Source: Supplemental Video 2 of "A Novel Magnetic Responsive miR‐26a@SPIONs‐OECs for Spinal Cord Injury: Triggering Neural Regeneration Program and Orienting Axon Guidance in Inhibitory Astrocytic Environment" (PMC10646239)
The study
The authors load cultured olfactory ensheathing cells (OECs, glial cells of the olfactory system) with PEI-coated superparamagnetic iron oxide nanoparticles (SPIONs), with or without a miR-26a plasmid, and test how the cells behave with and without an external magnetic field, as a possible graft for spinal cord injury.

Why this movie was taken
It is one of two live-imaging movies of OECs in culture, one control and one SPION-loaded, described as being under the magnetic field. The caption does not say which is which; from the order, Video 2 is probably the SPION-loaded cells, but this is unsure. The cells carry lentiviral mCherry (red), a label for the cells; the particles themselves are not labelled. Single panel, red on black. No clock, scale bar or field arrow is visible in the frames seen; frame interval, duration and field direction in the picture are not given. Many frames are repeats (about 436 distinct of 3613). The species of the OECs is not stated in the main text.

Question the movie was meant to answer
How do the shape, position and direction of the labelled cells behave over time in this condition?

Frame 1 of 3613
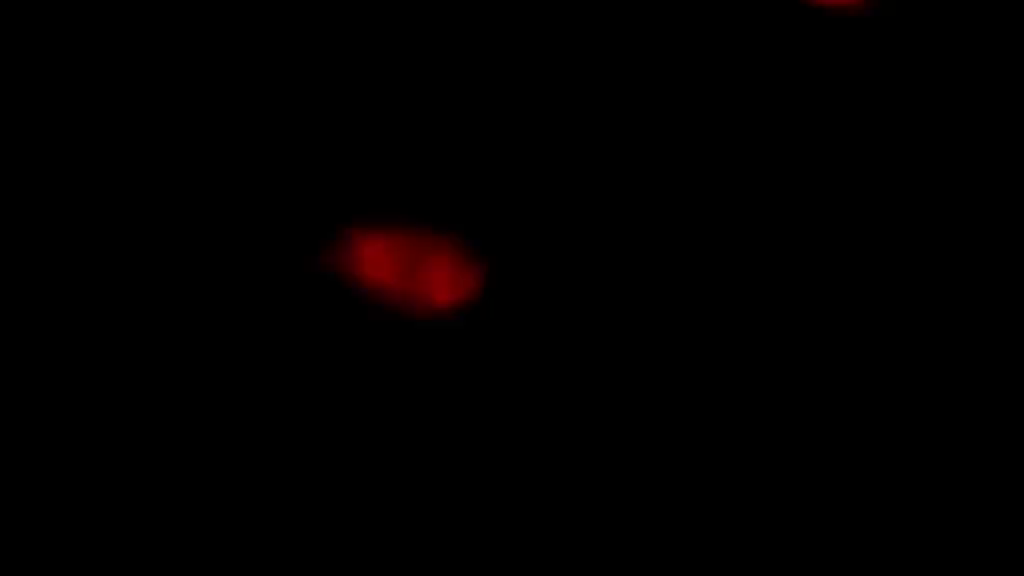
Olfactory ensheathing cells are migratory glia that wrap olfactory axon bundles and help them grow from the nose into the olfactory bulb, which is why they are candidates for grafting into injured spinal cord. In culture they usually switch between flattened and spindle shapes. They crawl by extending actin-driven protrusions, gripping the substrate through integrins and pulling the rear in by actomyosin contraction. Cells given PEI-coated iron oxide particles generally take them up into endosomes, so a magnetic field gradient could pull on the cell from inside and bias its shape or direction. The experiment asks whether that happens, although it is unsure that these cells carry particles, and the field direction is unknown.

At the start, one OEC lies in view as a compact, slightly elongated body, tapering at one end and blunt at the other, with no long process visible; a second cell only just enters the field. Thin processes could hold too little mCherry to show. The mCherry is stronger in two lobes with a dimmer zone between them, which probably reflects uneven cell thickness, though two touching cells or a recently divided pair would look similar. The taper suggests mild polarity, but a single frame cannot say which end leads, or whether the cell is moving at all.

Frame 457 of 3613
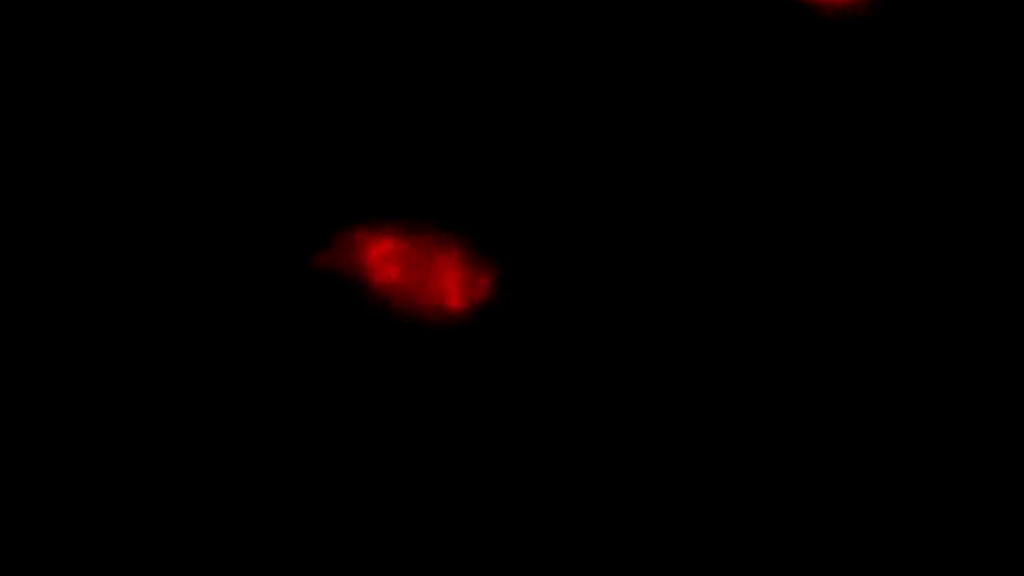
The OEC stays anchored, but its body is creeping slowly toward its blunt end. Both mCherry-rich lobes move that way by a small fraction of a cell length, gradually and at nearly constant spacing, and the blunt margin advances with them. The clipped neighbour shows no matching sideways shift, which argues against simple stage drift. The tapered end does not follow; its faint tip persists and looks slightly longer, so the cell is probably stretching a little between an advancing front and a rear that is still attached. Actin protrusion at the blunt end and adhesions not yet released at the tip would explain this, although the tip could also be a second, weak protrusion.

The lobes' fixed spacing gives no sign of a pair separating. The mCherry brightens in both cells. Its brief jumps, shared by both, look like focus or exposure, but the slow rise could equally be reporter accumulating in both cells, and either may exaggerate the tip's growth. With the field direction unknown, this slow creep could be ordinary crawling or magnetic bias.

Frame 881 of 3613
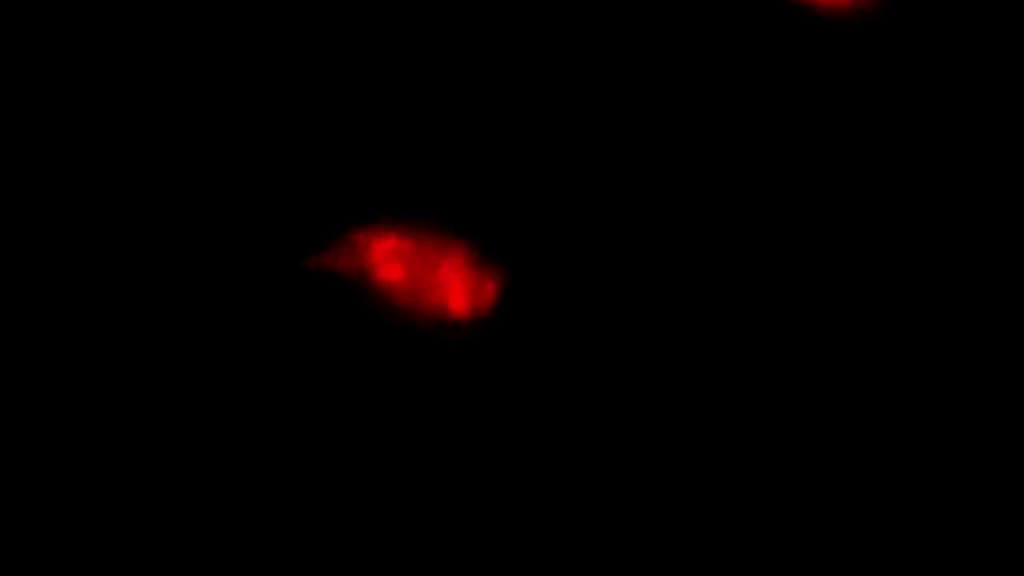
The OEC has nearly stopped creeping and is now mostly reshaping in place. Its lobes and blunt margin advance slightly early in the interval, then hold almost still, so the earlier movement has not become sustained migration. Meanwhile the tapered end changes from a small knob into a smoother, pointed cone, and the upper flank behind the blunt end becomes slightly hollowed. Both suggest mild elongation toward a spindle shape, probably through cortical tension between adhesions at opposite ends, though slow protrusion of the tip is equally possible.

Within the lobe nearer the tip, a compact mCherry-rich patch becomes distinct, perhaps from local thickening or rearranged cytoplasm; it cannot be read as particles. The mCherry again brightens in both cells, which cannot separate an imaging change from a rising reporter level, and it makes the tip's apparent late lengthening uncertain. A magnetic pull is not ruled out, but the cell shows no steady drift that would point to one.

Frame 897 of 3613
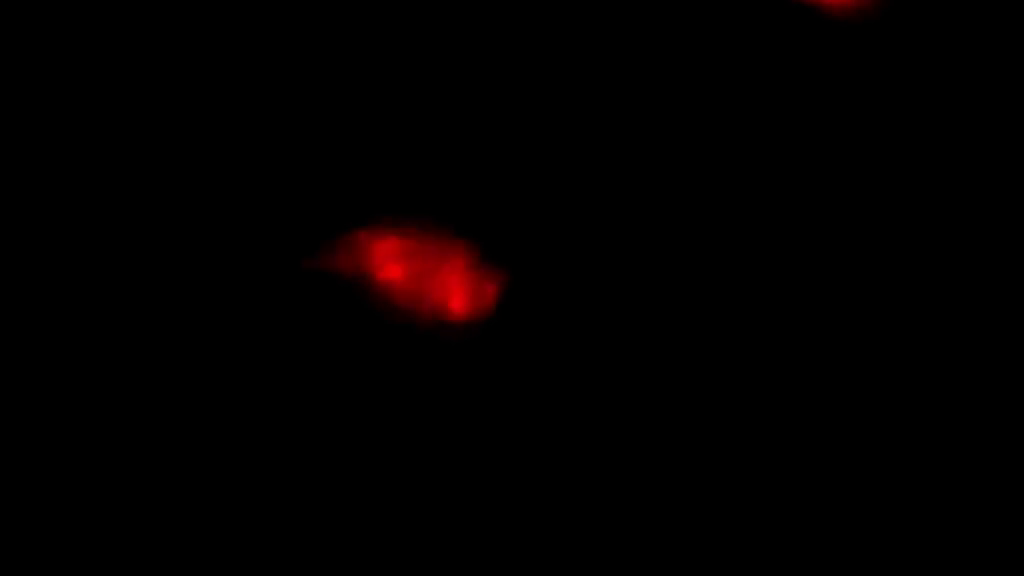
The OEC holds its position and outline over this short interval, as expected of a cell still adhering to its substrate. Both lobes stay in place, with no further creep toward the blunt end. The mCherry softens and dims within the first half of the interval, so the lobes stand out less and the tapered tip fades almost to background. The neighbour also dims slightly, so a small loss of focus or exposure is likelier than cytoplasm draining from the tip or the tip retracting.

This weakens my earlier reading of a lengthening, sharpening tip, since its visible extent depends on image brightness and focus. The compact patch in the lobe nearer the tip stays put through the dimming, so it is probably a real thicker or mCherry-rich region. The blunt end's upper corner looks marginally more angular, too little to call a protrusion. Nothing here indicates a directed response to the field.

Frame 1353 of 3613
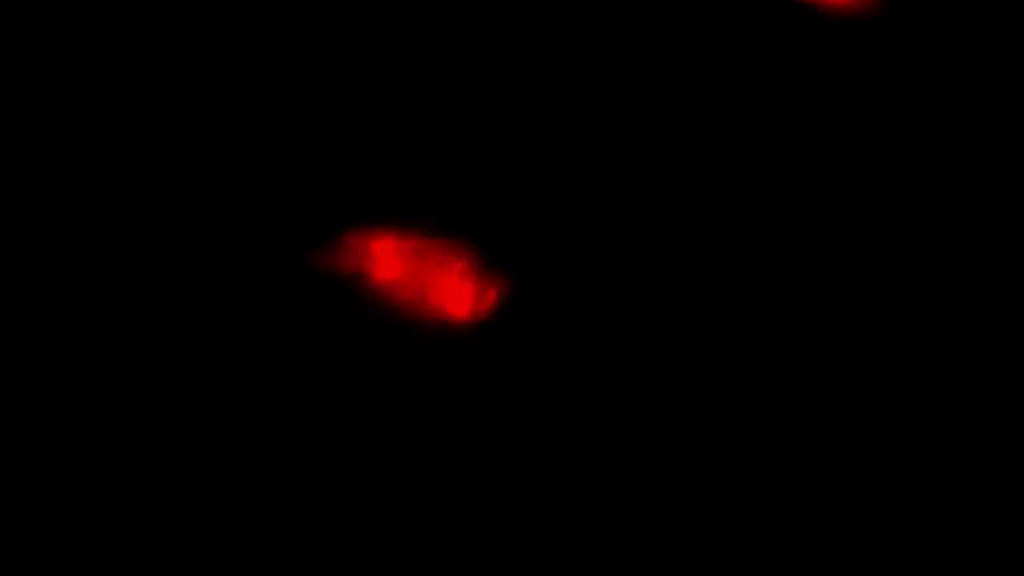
The OEC stays anchored and keeps its orientation, with no net crawling. Both mCherry-rich lobes hold their positions and spacing, and the tapered tip only fades in and out without clearly lengthening or retracting. The early creep has therefore not resumed, and the cell shows no steady displacement of the kind a strong magnetic pull might produce; firm adhesion could still be resisting a weaker one.

What changes is the mCherry within the body. The lobe near the blunt end broadens from a narrow ridge, and the compact patch in the other lobe merges with its surroundings. The signal peaks late and then partly falls, and the neighbour brightens at the peak too, so focus, exposure or saturation probably explains much of this. The lobes stay fuller afterward, which leaves room for slight local thickening as cytoplasm shifts inside a fixed footprint. The blunt end's upper corner softens slightly, with no lasting protrusion.

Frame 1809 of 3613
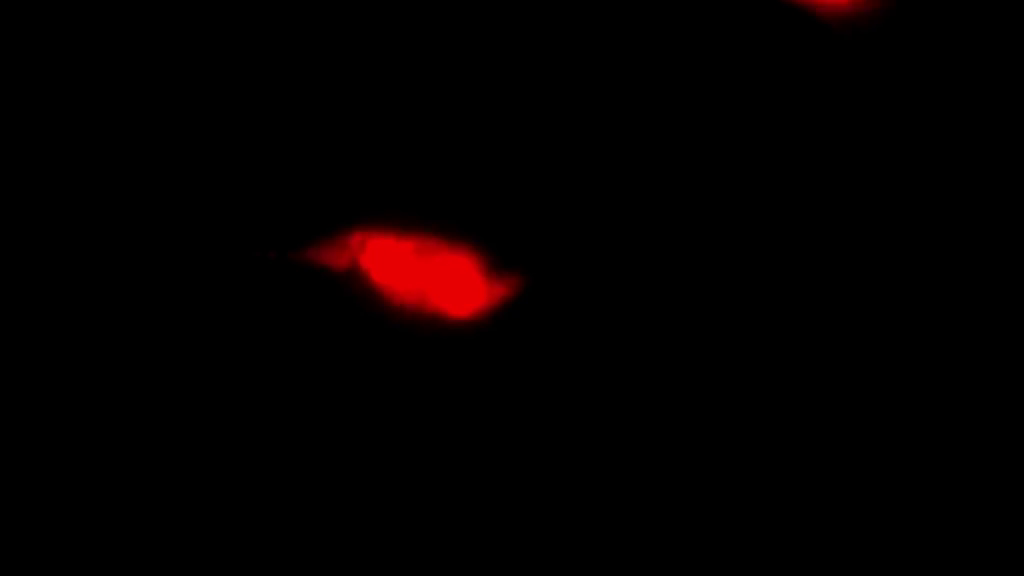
The OEC is now becoming more clearly spindle-shaped, extending at both ends while its body stays anchored. From the end farther from its neighbour, a thin, faint process appears early and reaches gradually outward, with only a trace visible at its far tip by the end. The dim cytoplasm at its base also extends into a clearer cone. The opposite end draws out more slowly from a rounded margin into a short point, while the lobes barely move.

Two-ended extension probably combines actin protrusion with adhesion at each tip, perhaps with microtubules supporting the longer process. Balanced traction could explain why the body does not travel. The mCherry-rich lobes merge as the signal saturates, with a slight rise in the neighbour, so imaging contributes; but the process changes while its signal weakens, so brightness alone is an unlikely explanation. This revives the elongation reading I had weakened. Alignment with the field remains untestable, and extension both ways gives no clear sign of a one-way pull.

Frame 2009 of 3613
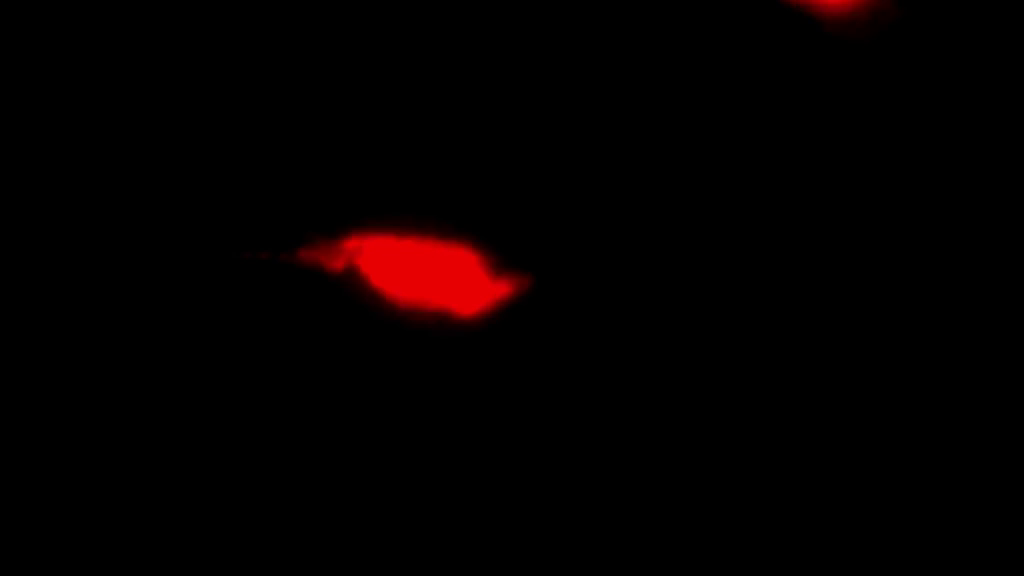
The OEC continues to draw out into a spindle, with its body still anchored. The process at the end farther from its neighbour remains a faint thread that appears and fades, reaching slightly farther by the end, and the cone at its base also lengthens a little. A small notch beneath that cone persists, marking it off from the body. Cytoplasm there is probably being shaped into a thin, adherent process under tension, although brighter signal could exaggerate the cone's reach.

The end nearer the neighbour changes more steadily. A small mCherry-rich spot, already present at this end while it was still blunt, sits at the base of the short point and brightens, then merges with the body as the point advances a little and a hollow forms above it. Cytoplasm is probably entering a growing protrusion there; the spot cannot be read as particles. Saturation now hides both lobes, and the neighbour also brightens, so the fuller body is not evidence of growth. Extension at both ends without net travel still favours balanced traction over a one-way pull.

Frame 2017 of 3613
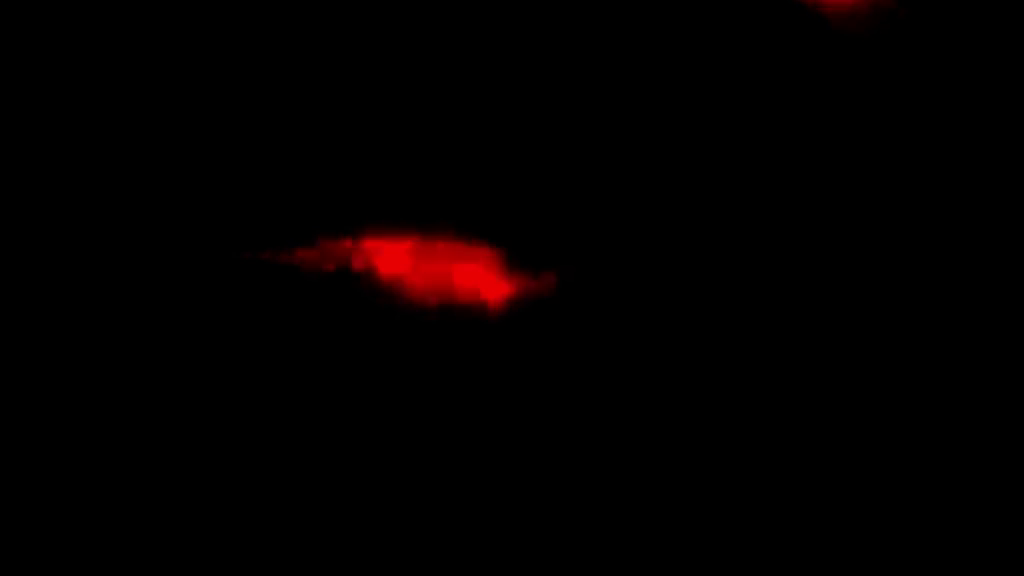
The OEC lengthens abruptly, with the end nearer its neighbour stepping outward by roughly a tenth of the cell's length, then holding. The bright front of the body behind it steps forward too, and the body becomes slimmer. At the opposite end, the base of the process forms a longer, continuous taper even though the mCherry has dimmed, so elongation looks real there as well. The faint outermost thread tells us nothing about attachment, because it is an unrefreshed remnant of the previous picture. Protrusion and new adhesion at the advancing end probably draw cytoplasm forward, but a fixed rear cannot be claimed from this interval.

Both cells dim at the same moment as the shape jumps. That points to a break in recording with changed imaging conditions, during which ordinary gradual extension went unseen, rather than to a fast cell. The neighbour's visible edge also shifts slightly the same way, so a small field shift may contribute.

The OEC's two lobes reappear, so the earlier fullness was largely saturation, not lobes merging. Whether the elongation is one-sided is unresolved, and it cannot be tied to the field.

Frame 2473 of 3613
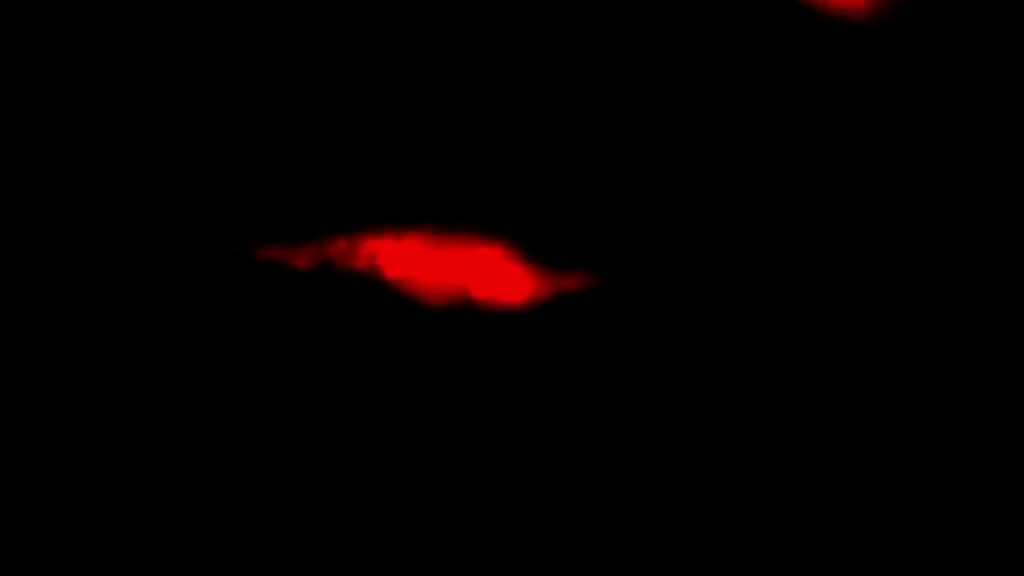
The OEC keeps elongating toward the end nearer its neighbour, now gradually: the point advances through most of the interval and slows late, and the body margin behind it moves out mainly in the second half. The neighbour edges the same way only a small fraction as far, so field drift can explain little of this. The gradual advance also supports real protrusion behind the earlier abrupt step, whose suddenness was probably a sampling gap. Actin-driven growth with new adhesions at the tip, followed by cytoplasm moving forward, would explain a leading point with a lagging body.

The opposite process does not retract; it creeps outward, less than half as far as the leading point. It settles early into a tapered stalk with a small swelling and a narrower neck next to the body, and a very faint thread appears beyond it later, so the rear still grips while both ends extend. The swelling is probably trapped cytoplasm or a local adhesion, not identifiable particles.

Both cells brighten, so the lobes' late merging and some of the margin's advance reflect saturation. Two-ended stretching led by one end fits ordinary polarization; a magnetic contribution remains untestable.

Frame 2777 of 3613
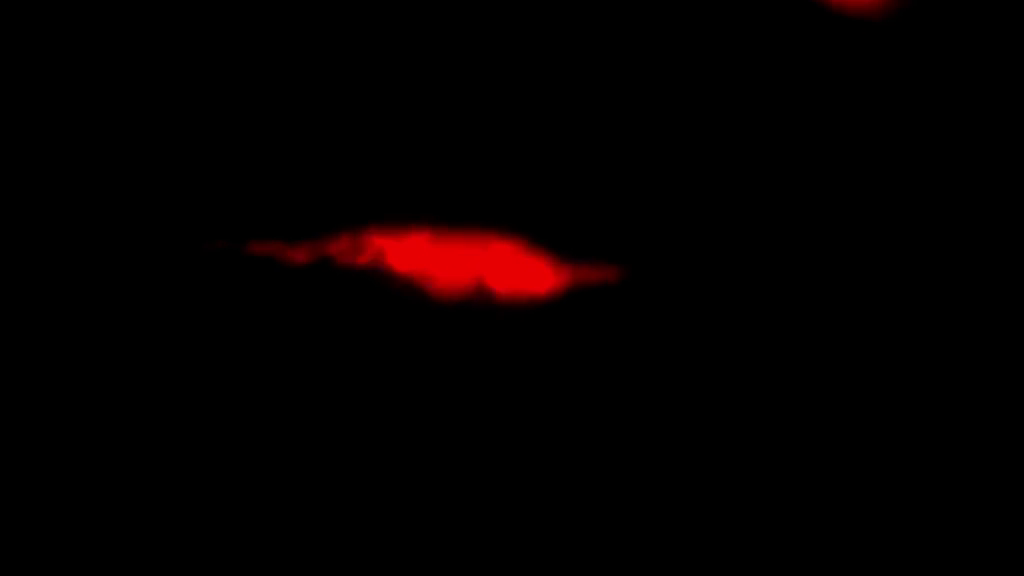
The OEC keeps stretching along its axis, and its body is now following the leading point toward the neighbour's end. The point advances gradually, while the body margin behind it catches up mainly in the second half, so the leading process keeps about the same length. This fits actin protrusion and new adhesion in front, with actomyosin then drawing cytoplasm forward.

The opposite stalk does not retract and reaches slightly farther outward, so the cell lengthens by roughly a tenth; its rear adhesions probably still hold. The lobe nearer the neighbour extends more than the cleft beside it moves, and the cleft sharpens late. That suggests uneven stretching within one cell, although two attached cells drawing apart are no longer so easily dismissed, and saturation hides the boundary.

The neighbour's visible edge shifts a little the same way, so some shared displacement is possible, but shift alone cannot move the two tips apart. This elongation still cannot be assigned to the magnetic field.

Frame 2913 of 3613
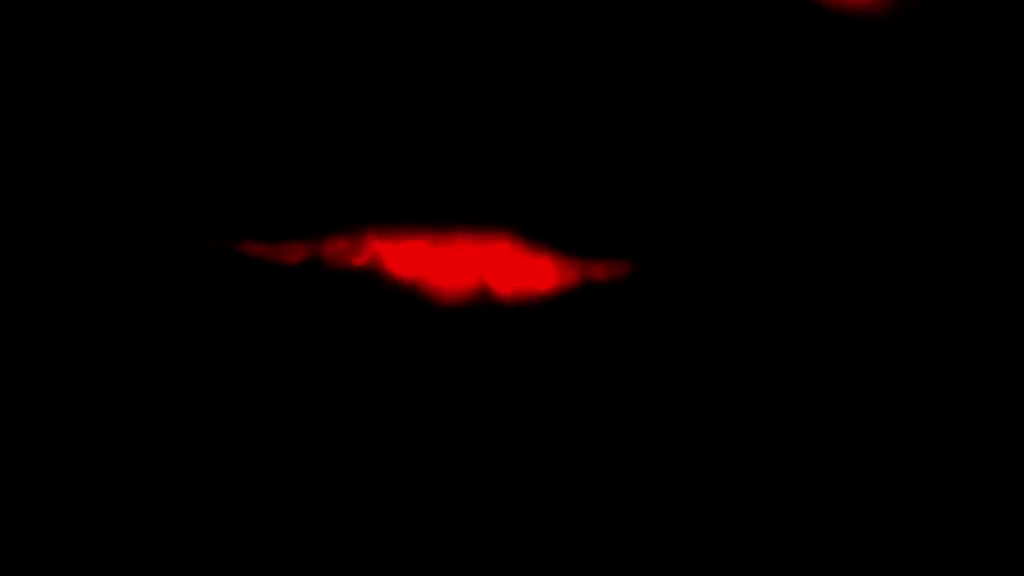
The OEC keeps drawing out into a spindle from both ends, but the middle of its body has nearly stopped following the leading point. The process nearer the neighbour advances in small steps, and the opposite stalk reaches outward too, mainly in the first half, each by about 3% of cell length. The mCherry hardly brightens overall and the neighbour dims clearly without shifting, so brighter imaging does not explain the extension. The tips move in opposite directions, so drift cannot explain it either.

The lobe nearer the neighbour narrows from a blunt shoulder into a tapered base for its process. Cytoplasm is probably being drawn into that process under tension, between adhesions at both tips. The neck beside the stalk's swelling becomes slightly clearer, as uneven stretching of a thin process could produce.

The cleft stays nearly fixed and does not widen, giving no support to two cells separating. Two-ended growth around a nearly stationary body supports balanced traction. It fits elongation better than directed migration, and whether it follows the field axis remains unknown.

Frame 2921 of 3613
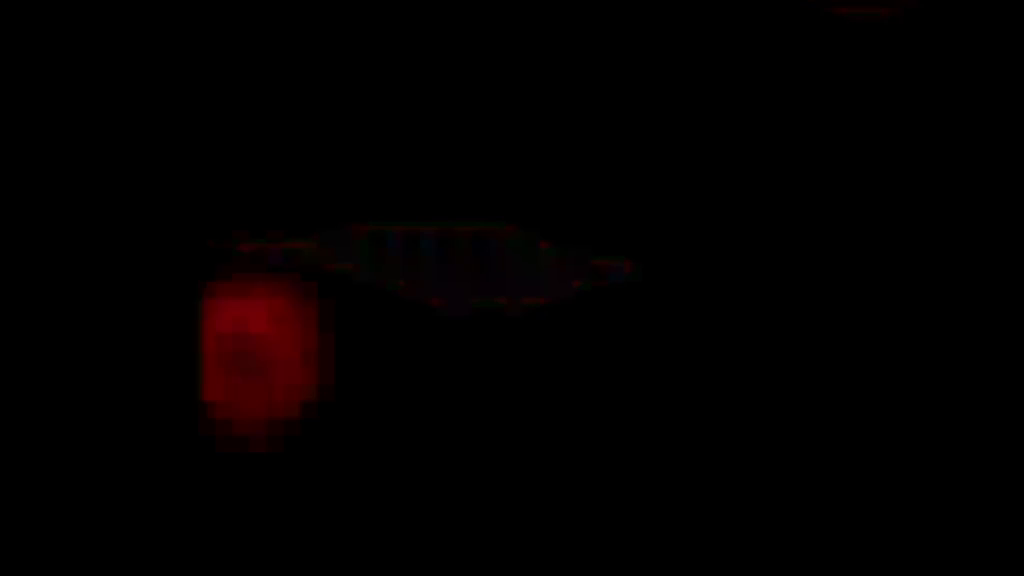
The view of the OEC is interrupted here, so this interval shows no response by the cell. The elongated cell and its neighbour lose their mCherry together, leaving only broken traces exactly along their last outlines, which are compression residue rather than membrane remnants. Lysis, detachment or bleaching would be unlikely to strike two separated cells at once, and none would account for a new labelled body appearing beside the old stalk at the same moment.

The new mCherry-positive body is probably an OEC from another imaged position, inserted by mistake. The companion movie of this study has similar stray views of other cells, each lasting only a few frames, so a brief misplaced picture is likelier than a lasting change of scene. The body is cut off by the field edge and too coarsely rendered to reveal its shape, polarity or processes. The first OEC was last seen drawn out at both ends with its body nearly stationary, and nothing here shows that it moved, retracted or died. The stray body's position cannot be read as migration from there, and it says nothing about the field.

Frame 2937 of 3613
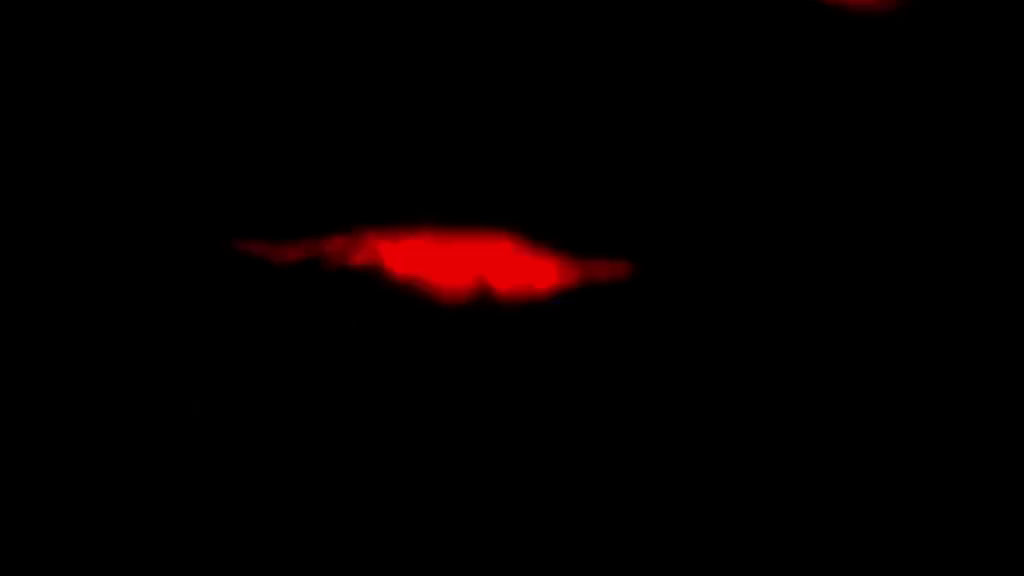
The OEC is still the same anchored, spindle-shaped cell, and it shows no clear response across the interruption. It reappears with both processes, the swelling and neck of the stalk, and the notch in its lower margin, in essentially the outline its faint traces had kept; its two tips and the notch lie within about 1% of a cell length of where they were. The neighbour returns close to its place, shifted slightly toward the OEC's leading side. The body that appeared beside the stalk has gone, so it cannot be counted as another OEC in this field.

The persistence of both thin processes suggests that adhesions at the two ends still hold the stretched shape, probably against actomyosin tension along the body. The central mCherry is saturated, so its fullness says nothing about growth. How much real time the break covers is unknown, but the almost unchanged outline makes a long gap unlikely. The elongated state appears stable here, with no body displacement to suggest a magnetic pull.

